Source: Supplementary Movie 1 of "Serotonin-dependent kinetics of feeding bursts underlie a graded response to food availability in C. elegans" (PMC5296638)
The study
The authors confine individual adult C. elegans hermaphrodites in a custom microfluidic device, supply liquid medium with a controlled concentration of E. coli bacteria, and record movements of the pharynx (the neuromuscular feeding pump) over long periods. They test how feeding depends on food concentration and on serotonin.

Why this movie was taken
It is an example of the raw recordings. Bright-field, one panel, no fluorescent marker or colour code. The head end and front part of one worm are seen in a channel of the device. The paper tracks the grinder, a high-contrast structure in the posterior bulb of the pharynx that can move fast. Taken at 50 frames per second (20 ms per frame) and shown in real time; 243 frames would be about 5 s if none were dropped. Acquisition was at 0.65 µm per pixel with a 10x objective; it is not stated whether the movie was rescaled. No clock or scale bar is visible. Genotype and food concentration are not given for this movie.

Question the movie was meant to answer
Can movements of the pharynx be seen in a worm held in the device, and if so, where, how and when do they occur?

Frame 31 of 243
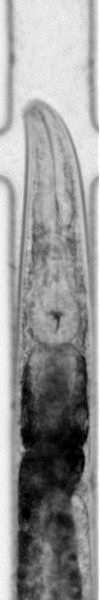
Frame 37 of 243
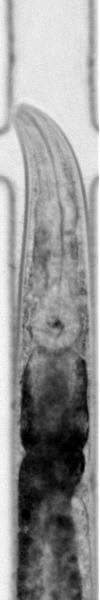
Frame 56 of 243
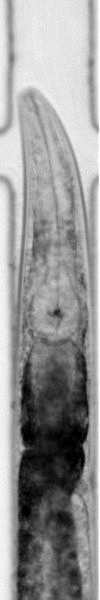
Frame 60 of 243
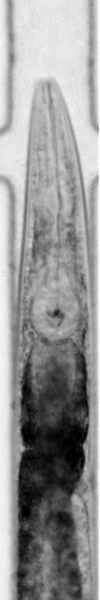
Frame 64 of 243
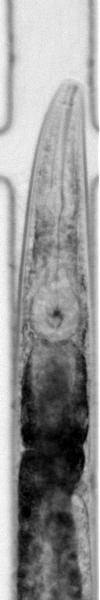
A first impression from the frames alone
The grinder may gather and recoil along different paths. In the sheets, partly gathered grinders take two forms. When the corpus lumen is broad (frames 14, 90, 104, 158, 180, 236; contracting or fully open), the cluster is tilted with a curved stem. When the corpus has already narrowed (frames 56, 83, 137, 229; relaxing), it is more often a star around a nearly upright stem. Frame 220 is less clear. If the return stroke does not retrace the power stroke, plate motion is a loop and not a back-and-forth movement. Inference: in small viscous systems a non-reciprocal loop could help push debris backward as well as crush it. The notes record both shapes but do not compare the two strokes.

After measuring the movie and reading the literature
Worm's food grinder returns by another path
In 30 of 31 well-tracked pumps in one movie and 21 of 21 in a second, the slit behind a worm's food-grinding teeth was more bowed while the teeth closed than while they reopened, so the seen motion is a loop and not a retraced back-and-forth.

The grinder is a set of cuticular plates in the terminal bulb. At rest it looks like a T: a crossbar of plates and a stem, the lumen lining behind them. In each pump the plates fold backward and reset. The first reader saw that part-folded grinders look different before and after the fold.

What cannot be tested comes first. There is no muscle signal and no particle tracking, so neither the cause nor any pushing of debris is shown. There are two movies, perhaps of one worm.

The shape difference is real. I registered the bulb, measured how far the plate had dropped and how far the stem bowed, and assigned the stroke from neighbouring frames. At intermediate folding the stem bow is 1.94 px outward (27 frames) and 0.54 px on return (13 frames); none of 5,000 shuffles matched this. The loop turns the same way in 30 of 31 well-registered pumps, where shuffling within pumps gives about half and at most 24. It weakens but survives when head bends are kept (48 of 53) and when no registration is used (45 of 53). Matching by hub height was mixed and reversed in one bin.

Blur was the strongest rival because the return is fast. In 12 of 13 return frames the stem was straighter than simulated blurs of the outward path allow; frame 65 was not. Outward images also fitted return frames worse than other return frames did in 11 of 13. Sharpness was similar in both strokes.

Supplementary Movie 2, with about nine frames per pump, has the same loop direction in 21 of 21 pumps, though a noisier first metric gave 23 of 26. There the stem bows before the plates fold in 20 of 21 outward strokes. On the return it straightens before they reopen in 15 of 21. The outward lead is therefore firm and the return lead moderate. The reader's relaxing frames 56, 83, 220 and 229 are early in the return, still inverted.

Different timing of muscles in the bulb, elastic recoil or passive lag of the lining would each give this pattern. A loop in projection says nothing about flow.

The source paper uses axial motion and difference intensity only; Fig. 2 and the first supplementary page add rates and durations. The nearest paper opened says contraction rotates the grinder; others give axial kymographs, tracking or timing between pharynx parts. None of the passages compares the strokes, but three feeding papers could not be read. A decisive test is several worms above 200 frames per second, in two orientations, with particles in the bulb.

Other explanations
1) Motion blur or frame blending of a retraced path. FOR: return is fast, often one frame. AGAINST: 12 of 13 return frames (all but frame 65; frame 20 only just) had a straighter stem than the 5th percentile of simulated blurs at the same W; return frames fitted better with other return frames than with outward frames in 11 of 13 (median residual 0.015 vs 0.029), outward frames 0 of 27. About 3%. 2) Head bending, bulb tilt or registration. FOR: bends move the bulb up to 12 px, and the count falls from 30/31 to 48/53 when they are kept. AGAINST: holds in good frames, in all thirds, and without registration (45/53). About 3%. 3) Focus or out-of-plane motion. FOR: single plane, not measurable directly. AGAINST: sharpness is similar (5.23 outward, 5.39 return) and Movie 2 agrees. If depth differs between strokes at the same pose, the 3D motion is still not retraced. About 4%. 4) Sparse sampling of Movie 1. AGAINST: comparison at matched W; Movie 2 has about 9 frames per pump. About 2%. 5) Passive lag of the lining: explains the loop, does not deny it; about as likely as active muscle timing, not distinguishable.

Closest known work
Nearest opened: PMC7239488 (passages), which says muscle contraction rotates the grinder, three plates attached to pm6 and pm7. Same organ and motion; left as new is the comparison of the two strokes and the stem-plate offset. PMC4585839 (opened, passages): grinder kymographs, axial displacement and contraction duration; one-dimensional, no path. PMC4791602 (opened, passages): different parts of the pharynx contract with slightly different timing; between parts, not within the bulb. PMC13399524 (opened, passages): grinder tracking, pump as biphasic axial motion; no loop in the passages. PMC4232772 (opened, passages): grinder growth at the molt. PMC9462848 (not opened): automated pump tracking. Three feeding papers or reviews tried by id were not in the open collection, so an earlier description there is not excluded.

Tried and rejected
Against the reading, or failed: hub-height matching reverses in its middle bin; cycles turning the other way, 1 of 31 strict, 4 of 51 or 5 of 53 with head bends, 8 of 53 registration-free; return frame 65 lies within the blur simulation (my first draft wrongly said 13 of 13); return-stroke lead of the stem in only 15 of 21 Movie 2 pumps; first Movie 2 metric 23 of 26; image components in Movie 2 gave only 6.9 net turns in 21.9 cycles, the second component perhaps mixed with bulb shift. The corpus-lumen measure differed between strokes (-26.6 outward, -20.7 return) but did not order the whole cycle, so the reader's corpus-based phase was not validated and was replaced by phase from neighbouring frames.

